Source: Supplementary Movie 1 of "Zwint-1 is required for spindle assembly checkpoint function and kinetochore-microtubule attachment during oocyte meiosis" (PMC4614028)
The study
The authors inject double-stranded RNA (dsRNA) into germinal vesicle stage oocytes from CD-1 mice to knock down Zwint-1, then let the oocytes mature in culture and test what Zwint-1 does in meiosis.

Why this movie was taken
It follows chromosomes in living oocytes. Two oocytes are shown side by side, as labelled: left, dsEGFP (control dsRNA); right, dsZwint-1 (knockdown). Both were coinjected with RNA encoding histone H2B-mCherry, which marks chromosomes (bright white here); the grey oocyte outline appears to be a transmitted-light image. After injection they were held for 13 h, then imaged on an inverted fluorescence microscope from 6 h to 10.5 h after germinal vesicle breakdown (GVBD), one frame every 15 min, played at 4 frames/s. The file holds more frames than this interval implies, so some are probably repeats or blends. No clock or scale bar is visible in the frames supplied.

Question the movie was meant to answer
How do the chromosomes behave during this period of meiosis, and does this differ between control and Zwint-1-knockdown oocytes?

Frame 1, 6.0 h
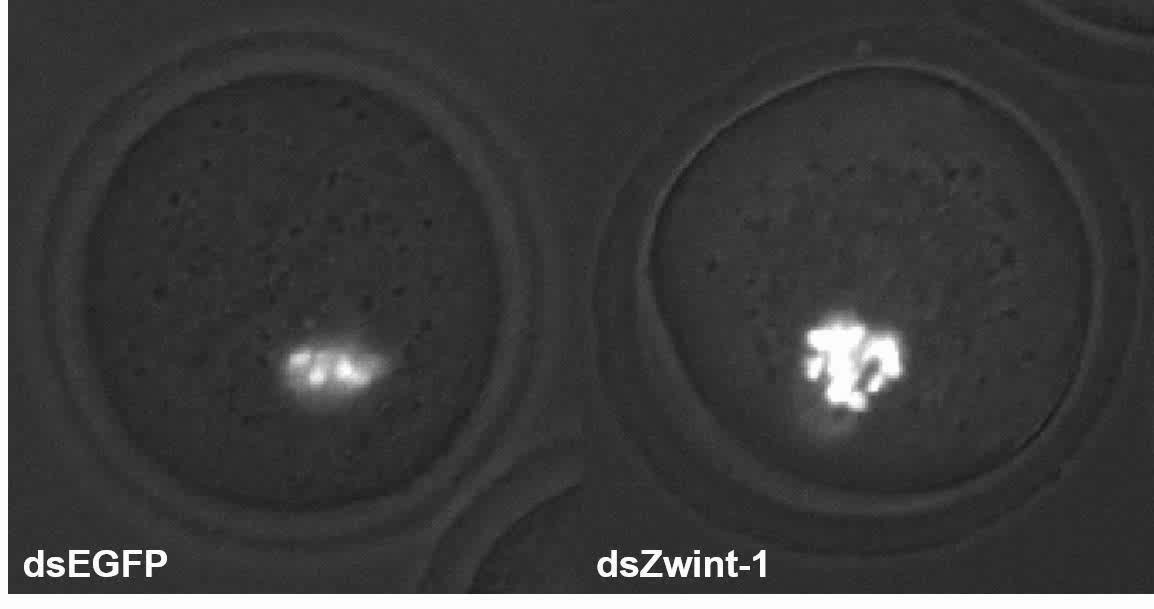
Both cells are mouse oocytes in meiosis I, each a large cell inside its zona pellucida, with no polar body visible. At this stage, homologous chromosomes are normally paired as bivalents, joined by crossovers and sister cohesion. A spindle built without centrioles captures their kinetochores, and Aurora kinases release wrong attachments so that homologues can face opposite poles. Unattached kinetochores feed the spindle assembly checkpoint, which restrains APC/C. Once it is satisfied, separase cuts arm cohesin, homologues part, and one set leaves in the polar body. In mitotic cells, Zwint-1 binds KNL1 and was proposed to recruit the RZZ complex and so Mad1–Mad2, although in HeLa cells RZZ recruitment needs Bub1 rather than Zwint-1 [PMC4458899]. Its loss in oocytes could weaken the checkpoint, attachment correction, or both.

At 6 h after GVBD, the control's H2B-mCherry-marked chromosomes form a compact, elongated band away from the cell centre, consistent with bivalents gathering on a metaphase plate. The knockdown's chromosomes form a broader, ragged cluster with lobes and gaps, and a faint, out-of-focus patch on its cortical side suggests that at least one bivalent lies outside it. Both point to poorer alignment. A tilted plate could look similar, and stronger, saturated signal exaggerates the cluster's size. The spindle is unlabelled, so attachments cannot be judged. The test is when each oocyte enters anaphase, and how cleanly its homologues separate.

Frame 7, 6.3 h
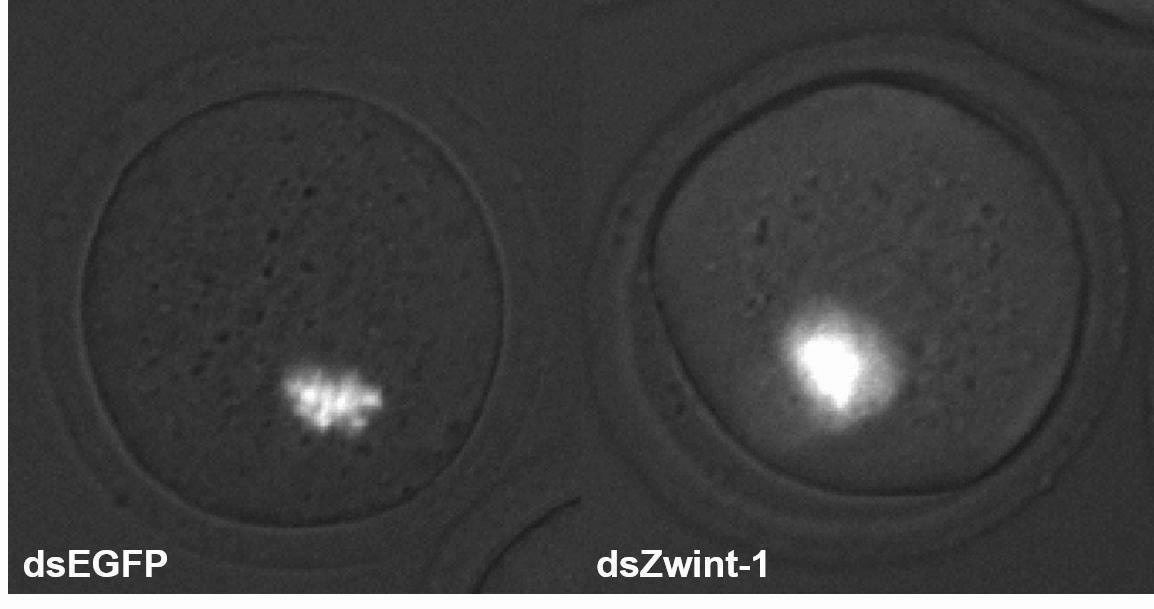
Neither oocyte has visibly begun anaphase, so arm cohesin presumably still holds the homologues together. In the control, the bivalents stay in one band that now resolves into short, roughly parallel bars across its width. This fits paired homologues under tension toward opposite poles, although the unlabelled spindle leaves that a guess. Allowing for a shift of the whole cell, the band is at most slightly nearer the cortex, too little over one interval to claim spindle migration.

The knockdown's faint patch comes into focus early in this interval as a small H2B-mCherry-marked body just outside the main cluster, on its cortical side. It is probably a bivalent that has not congressed, perhaps because its kinetochores are poorly attached or both tied to one pole. By 6.3 h the main mass looks smooth and rounded, but it is out of focus, so this shows neither chromosome compaction nor rescue of the stray body, whose place is taken by a faint haze.

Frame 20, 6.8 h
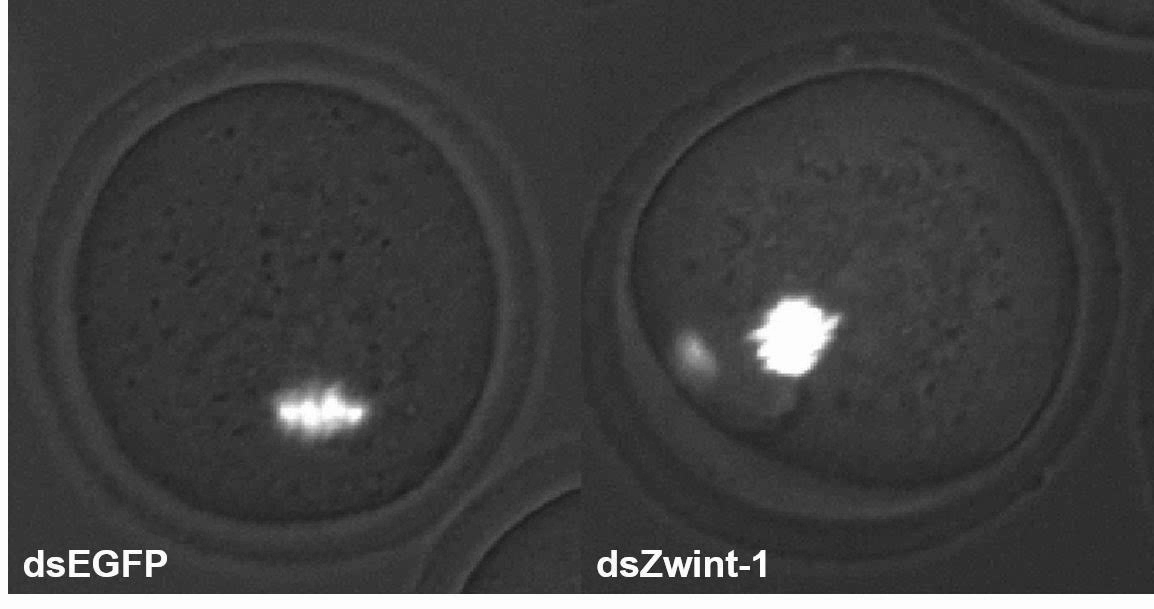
The knockdown oocyte still holds almost all its chromosomes in one mass, but a small stray group has come apart from it on the cortical side. At 6.5 h this is only a faint, out-of-focus H2B-mCherry patch; by 6.8 h it is a distinct body close to the cortex. It carries at most about 7% of the signal in the oocyte, an upper limit because the main mass is saturated, and one of a mouse oocyte's 20 bivalents would carry about 5%. It is therefore probably one or two bivalents that never joined the plate, perhaps the stray body seen earlier now sitting near the cortical spindle pole, rather than a departing set of homologues. The main mass is compact, with short spikes, and shows no parting into two sets, although saturation could hide a very early separation.

A curved boundary beside the main mass may be the oocyte surface starting to protrude. In mouse oocytes, loss of Cdk1 activity triggers anaphase and cortical protrusion together [PMC6168559], so anaphase may be close.

The control's bivalents stay in a narrow plate. It now lies farther out, at about 0.52 of the cell radius from the centre compared with 0.45 at 6.3 h, which fits a spindle still migrating toward the cortex.

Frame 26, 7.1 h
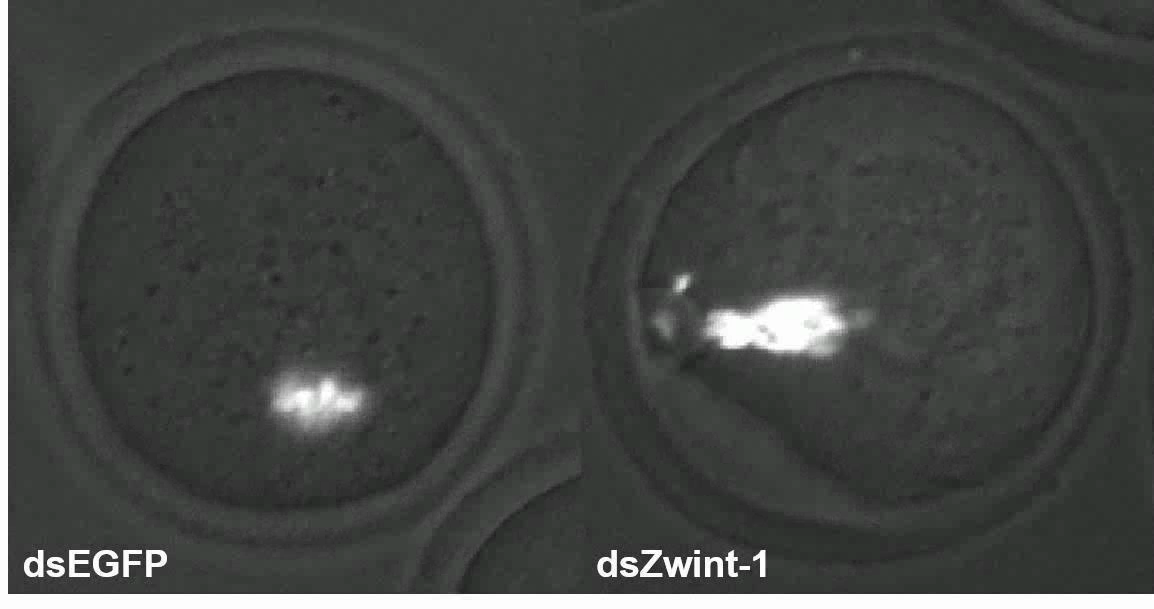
The knockdown oocyte is now visibly in anaphase I and is pulling its chromosomes apart unevenly. Within a single imaging step, the rounded H2B-mCherry mass becomes an irregular body about 1.7 times as long and pointing at the cortex, with a narrowed neck, a lobe on the cortical side and a faint piece trailing toward the cell centre. This fits homologues being pulled along the spindle axis with some lagging, probably because some kinetochores were unattached or wrongly attached when separase cut arm cohesin. Rotation or refocusing could also expose a stretch previously hidden in depth.

Two small chromatin pieces lie near the surface, ahead of the main body, and together hold only a few per cent of the signal. They are probably the stray bivalent or bivalents seen at 6.8 h. That anaphase went ahead without them is suggestive of a weak checkpoint but not proof: earlier work puts the signal needed to hold mouse oocytes at about eight kinetochores, and one bivalent has four [PMC3220673].

The oocyte surface beside the chromosomes has flattened, and the curved boundary seen at 6.8 h is no longer clear, so cortical remodelling is likely but a finished polar body is not shown.

The control's bivalents remain in one slightly blurred plate, still before anaphase.

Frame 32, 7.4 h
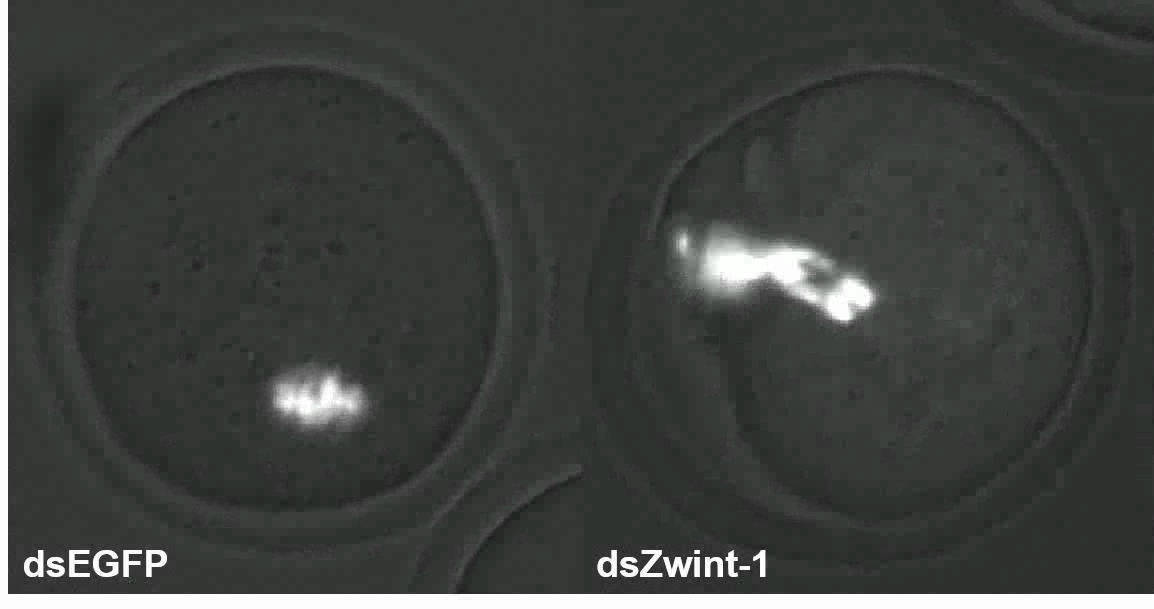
The knockdown oocyte is still in anaphase I, with its chromosomes spread between cortex and cell interior instead of parting into two clean sets. H2B-mCherry now marks a thick cortical mass, a narrow waist and two thin strands around a gap, ending in a pair of bright lobes deeper inside. The strands are probably lagging or stretched chromosomes, perhaps because some kinetochores are pulled toward both poles or some homologues are still joined by residual cohesin. The inner lobes may be chromosomes heading for the egg pole. One small piece still lies ahead of the main chromatin, near the surface.

The chromatin axis has tilted and the surface beside it has changed shape, so rotation may explain part of the new view, and blur hides detail in the cortical mass. Furrowing is possible, but no closed polar body is clear.

The control's bivalents stay in one compact plate, its short bars sharper again, with no sign of anaphase.

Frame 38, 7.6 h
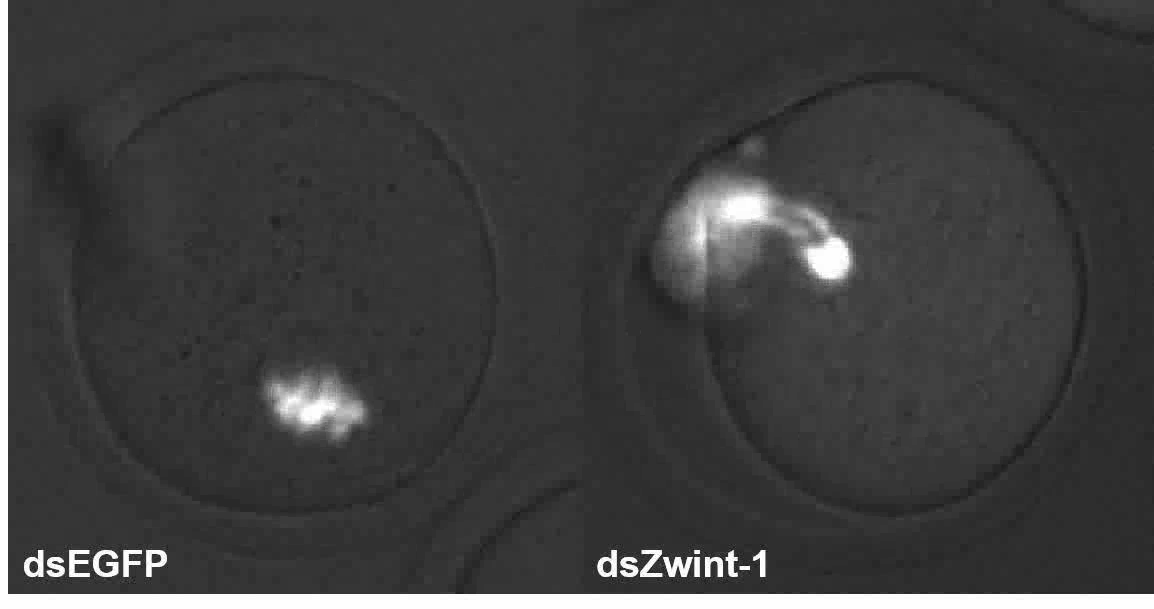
The knockdown oocyte is probably extruding its polar body while chromatin still bridges the two chromosome sets. The oocyte's edge now runs up through a broad H2B-mCherry glow, part of which fills a rounded bulge outside that edge. The glow is too diffuse to be condensed chromosomes in focus, so it is more likely out-of-focus chromatin in or near a forming polar body. The inner lobes have become one rounded mass, probably the chromosomes staying in the egg gathering at their pole, although saturation could merge them. Two thin, arched strands still join this mass to the cortical chromatin. Their persistence supports stretched or unresolved chromosomes over brief laggards, and a closing furrow could trap them. The focal plane shifted, so I cannot say that the small leading piece has rejoined or that the furrow has closed.

The control's plate looks tilted and slightly broader, with its short bars more distinct. Its bivalents remain one group, so a changed viewing angle is likelier than anaphase.

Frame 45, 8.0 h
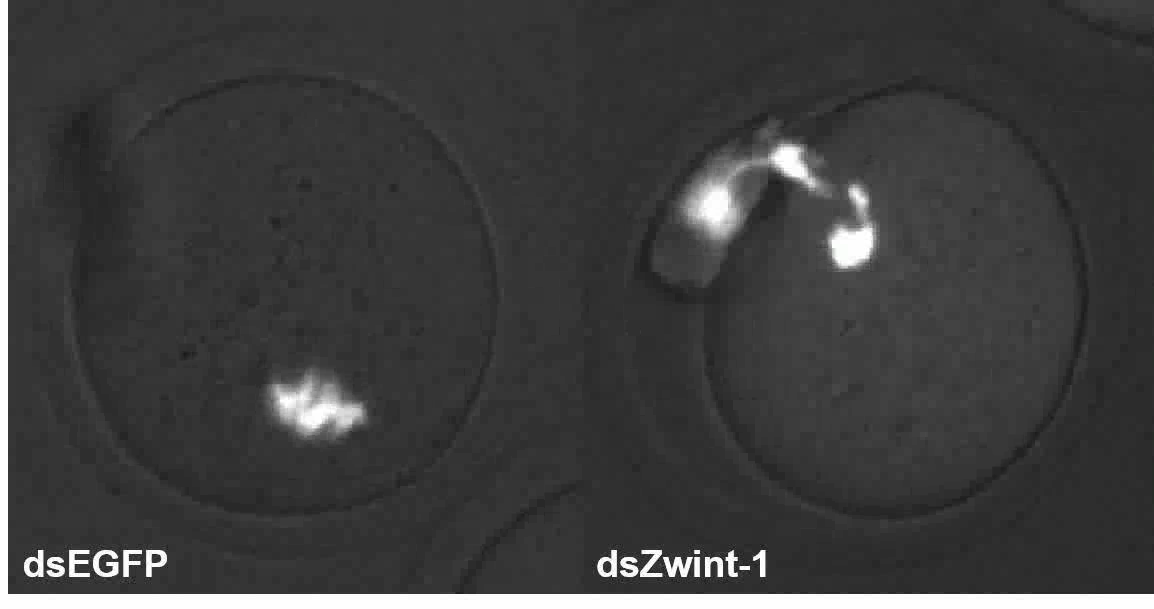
The knockdown oocyte has now pushed out a polar body without clearing its chromosomes from the division site. An elongated cell with its own outline lies pressed between the oocyte and the zona, with an H2B-mCherry mass inside it. From there a thin chromatin thread runs to a second bright clump at the junction with the oocyte, so what I treated as one cortical mass at 7.6 h was at least two groups. The clump is probably lagging chromosomes caught at or near the furrow, and the thread suggests unresolved chromatin under tension.

Toward the egg, the clump's tail and a stub from the inner mass now face each other across a gap where the paired strands ran. The bridge may have snapped or pulled free there, or simply left focus. Abscission is unproven, and an uneven chromosome count looks likely, though no chromosomes can be counted.

The control's bivalents remain in one plate, still before anaphase.

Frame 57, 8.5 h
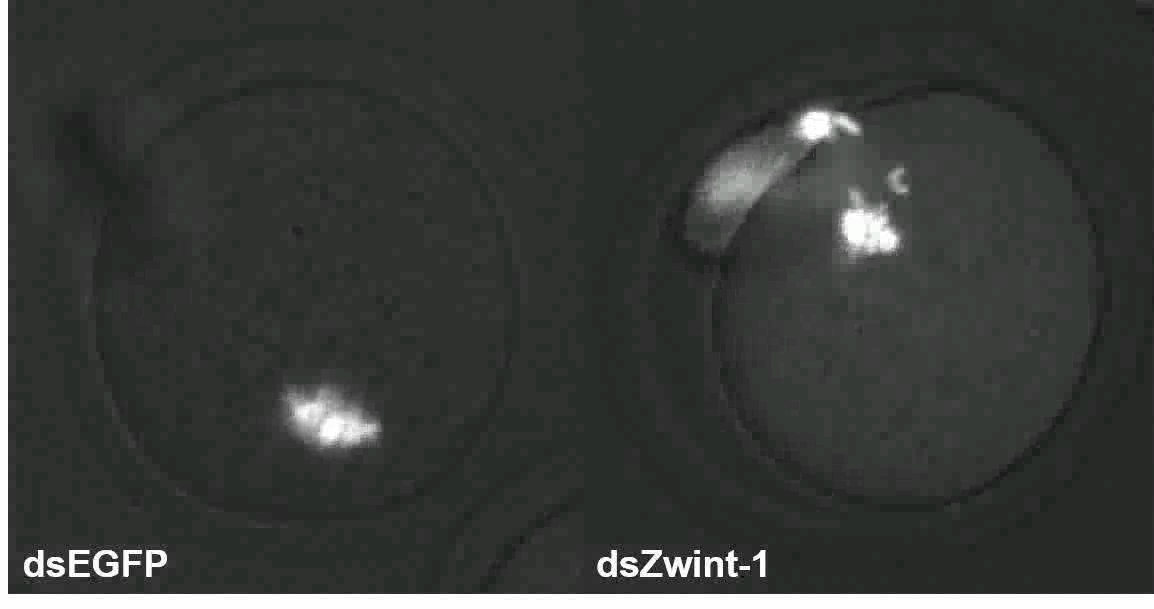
The knockdown oocyte is leaving anaphase I with its chromatin in several pieces. No strand now crosses the gap between the egg's chromosomes and the division site, and the gap stays open as the view shifts, so the bridge has more likely broken or pulled free than just left focus. The clump at the neck of the polar body has shed a small curved piece on the egg side, and another, C-shaped piece lies apart from the main egg set. These are probably lagging chromosomes or bridge fragments; H2B-mCherry cannot tell whole homologues from single chromatids.

The egg's main mass has gone from smooth to lumpy, suggesting condensed chromosomes spreading as a meiosis II spindle begins to form, although better focus could also reveal the lumps. Chromatin in the polar body is now only a diffuse glow, probably out of focus, so the connecting thread's fate is unknown.

The control's bivalents remain in one plate, still before anaphase.

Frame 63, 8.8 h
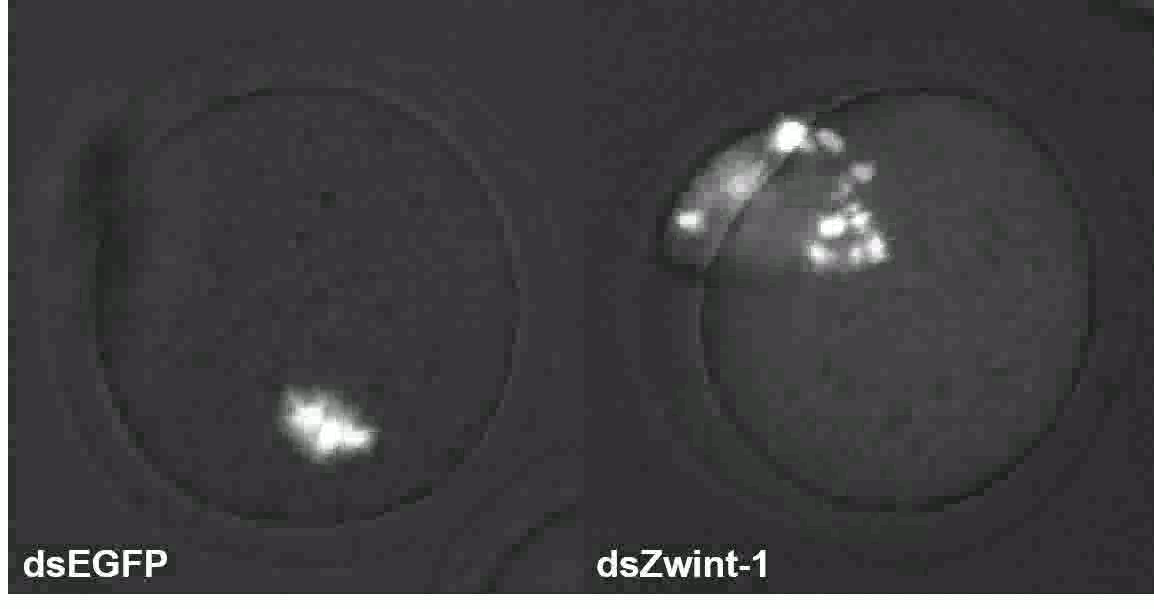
The knockdown egg's chromosomes have come apart from one lumpy mass into at least five separate H2B-mCherry bodies, some around a clear centre. This strengthens the idea that it is entering prometaphase II: oocytes go from meiosis I to II without an interphase, so condensed chromosomes would spread as the anaphase spindle is replaced. The change took a single imaging step and the view shifted, so refocusing may have revealed some of this spacing. Premature sister separation could also contribute, but sisters cannot be resolved.

Fainter bodies now run from this group toward the small piece beside the clump at the polar body's neck. They probably include the former C-shaped piece and are likely chromosomes left along the division axis. No continuous strand is visible, but the gap I described at 8.5 h is less empty than it seemed. In the polar body, a compact body at the far end and a blurred patch nearer the neck show that its chromatin is scattered too.

The control's bivalents remain in one slightly broader plate, without anaphase.

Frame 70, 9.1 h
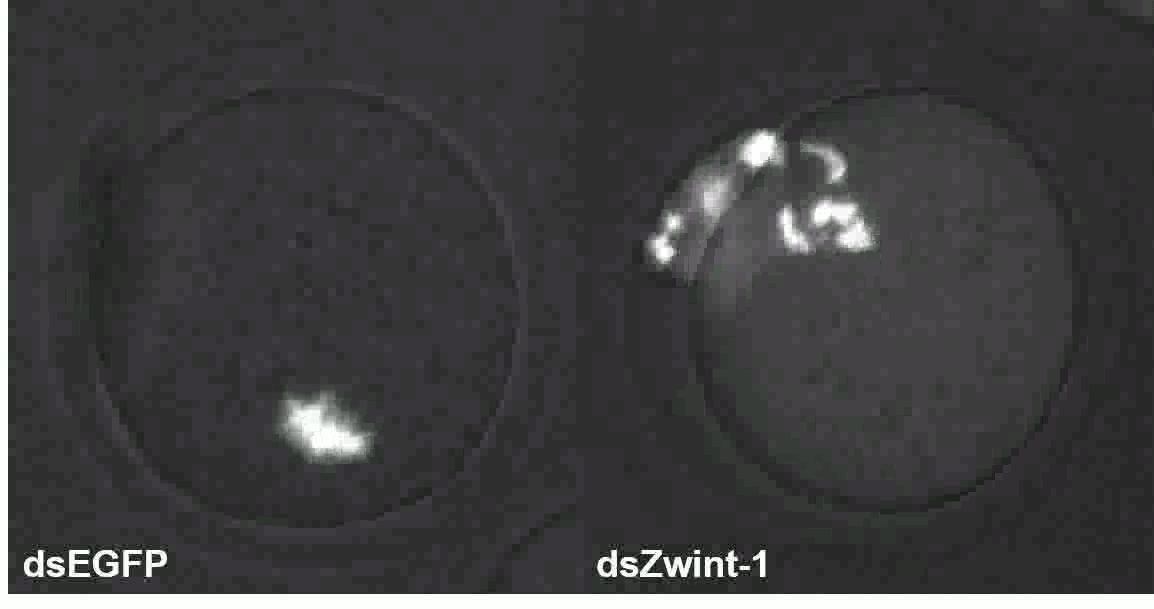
The knockdown egg's chromosomes are still rearranging without forming a plate, which fits prometaphase II with a spindle still being assembled. The separate H2B-mCherry bodies seen at 8.8 h now appear as an elongated bar on the polar body side and an irregular, curved cluster deeper in the egg. Chromosomes may be regrouping on new microtubules, but a changed view could merge or reveal bodies just as well.

Between this group and the polar body's neck, a smooth chromatin arc now lies where I described separate faint bodies. Some of those were probably parts of one stretched piece, perhaps a remnant of the anaphase bridge, although neighbouring chromosomes could look joined. The arc stops short of the bright clump, which now seems to lie on the polar body side of the boundary; this fits the furrow having parted them, but does not prove abscission. At the polar body's far end, the single compact body now resolves into at least two.

The control's bivalents remain in one plate, still before anaphase.

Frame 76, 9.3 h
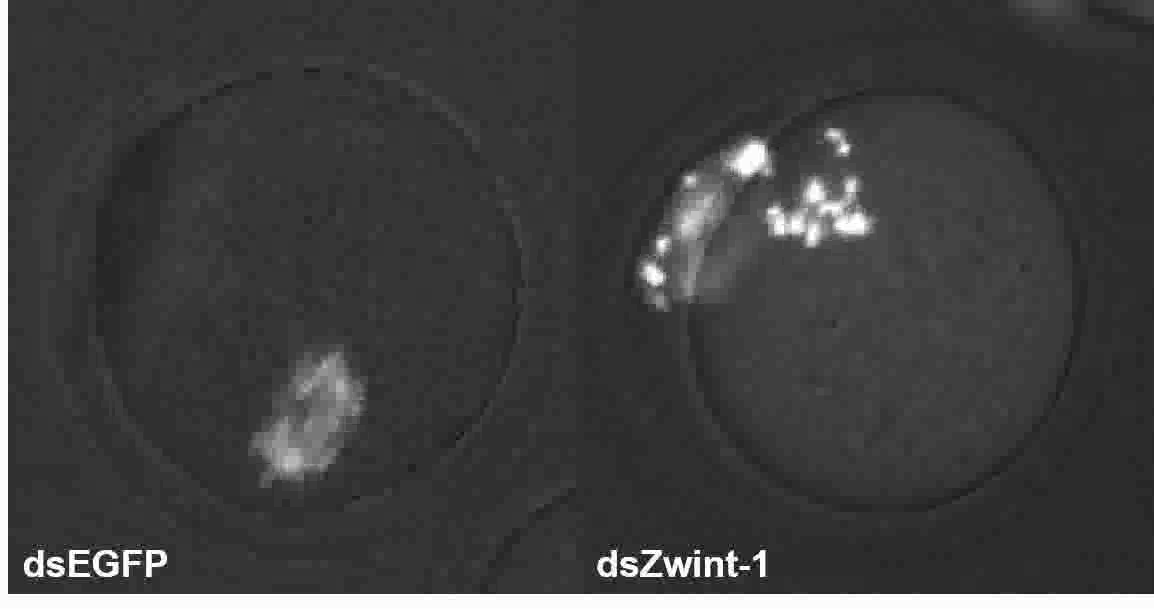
The control oocyte has probably entered anaphase I, about 2 h, or eight imaging steps, after the knockdown. Its H2B-mCherry-marked plate holds until late in the interval. In a single imaging step, the chromatin then stretches nearly at right angles to the old plate, into a dimmer, hollow shape about 1.5 times as long as the plate was wide, with one end near the cortex, while its total signal changes by less than a tenth. This fits homologues starting to part along the spindle axis after the checkpoint is satisfied and separase cuts arm cohesin. A plate turned face-on could also look hollow and dim, but should not become longer. Chromatin still lines the sides, so clean separation is unproven, and spanning chromatin this early need not be a defect.

The knockdown egg's bar and cluster have become many small bodies without a plate, as expected if condensed chromosomes individualize in prometaphase II, though better focus may contribute. The arc now appears as short, beaded pieces, weakening my 9.1 h idea of one stretched remnant. The polar body's chromatin is also more scattered.

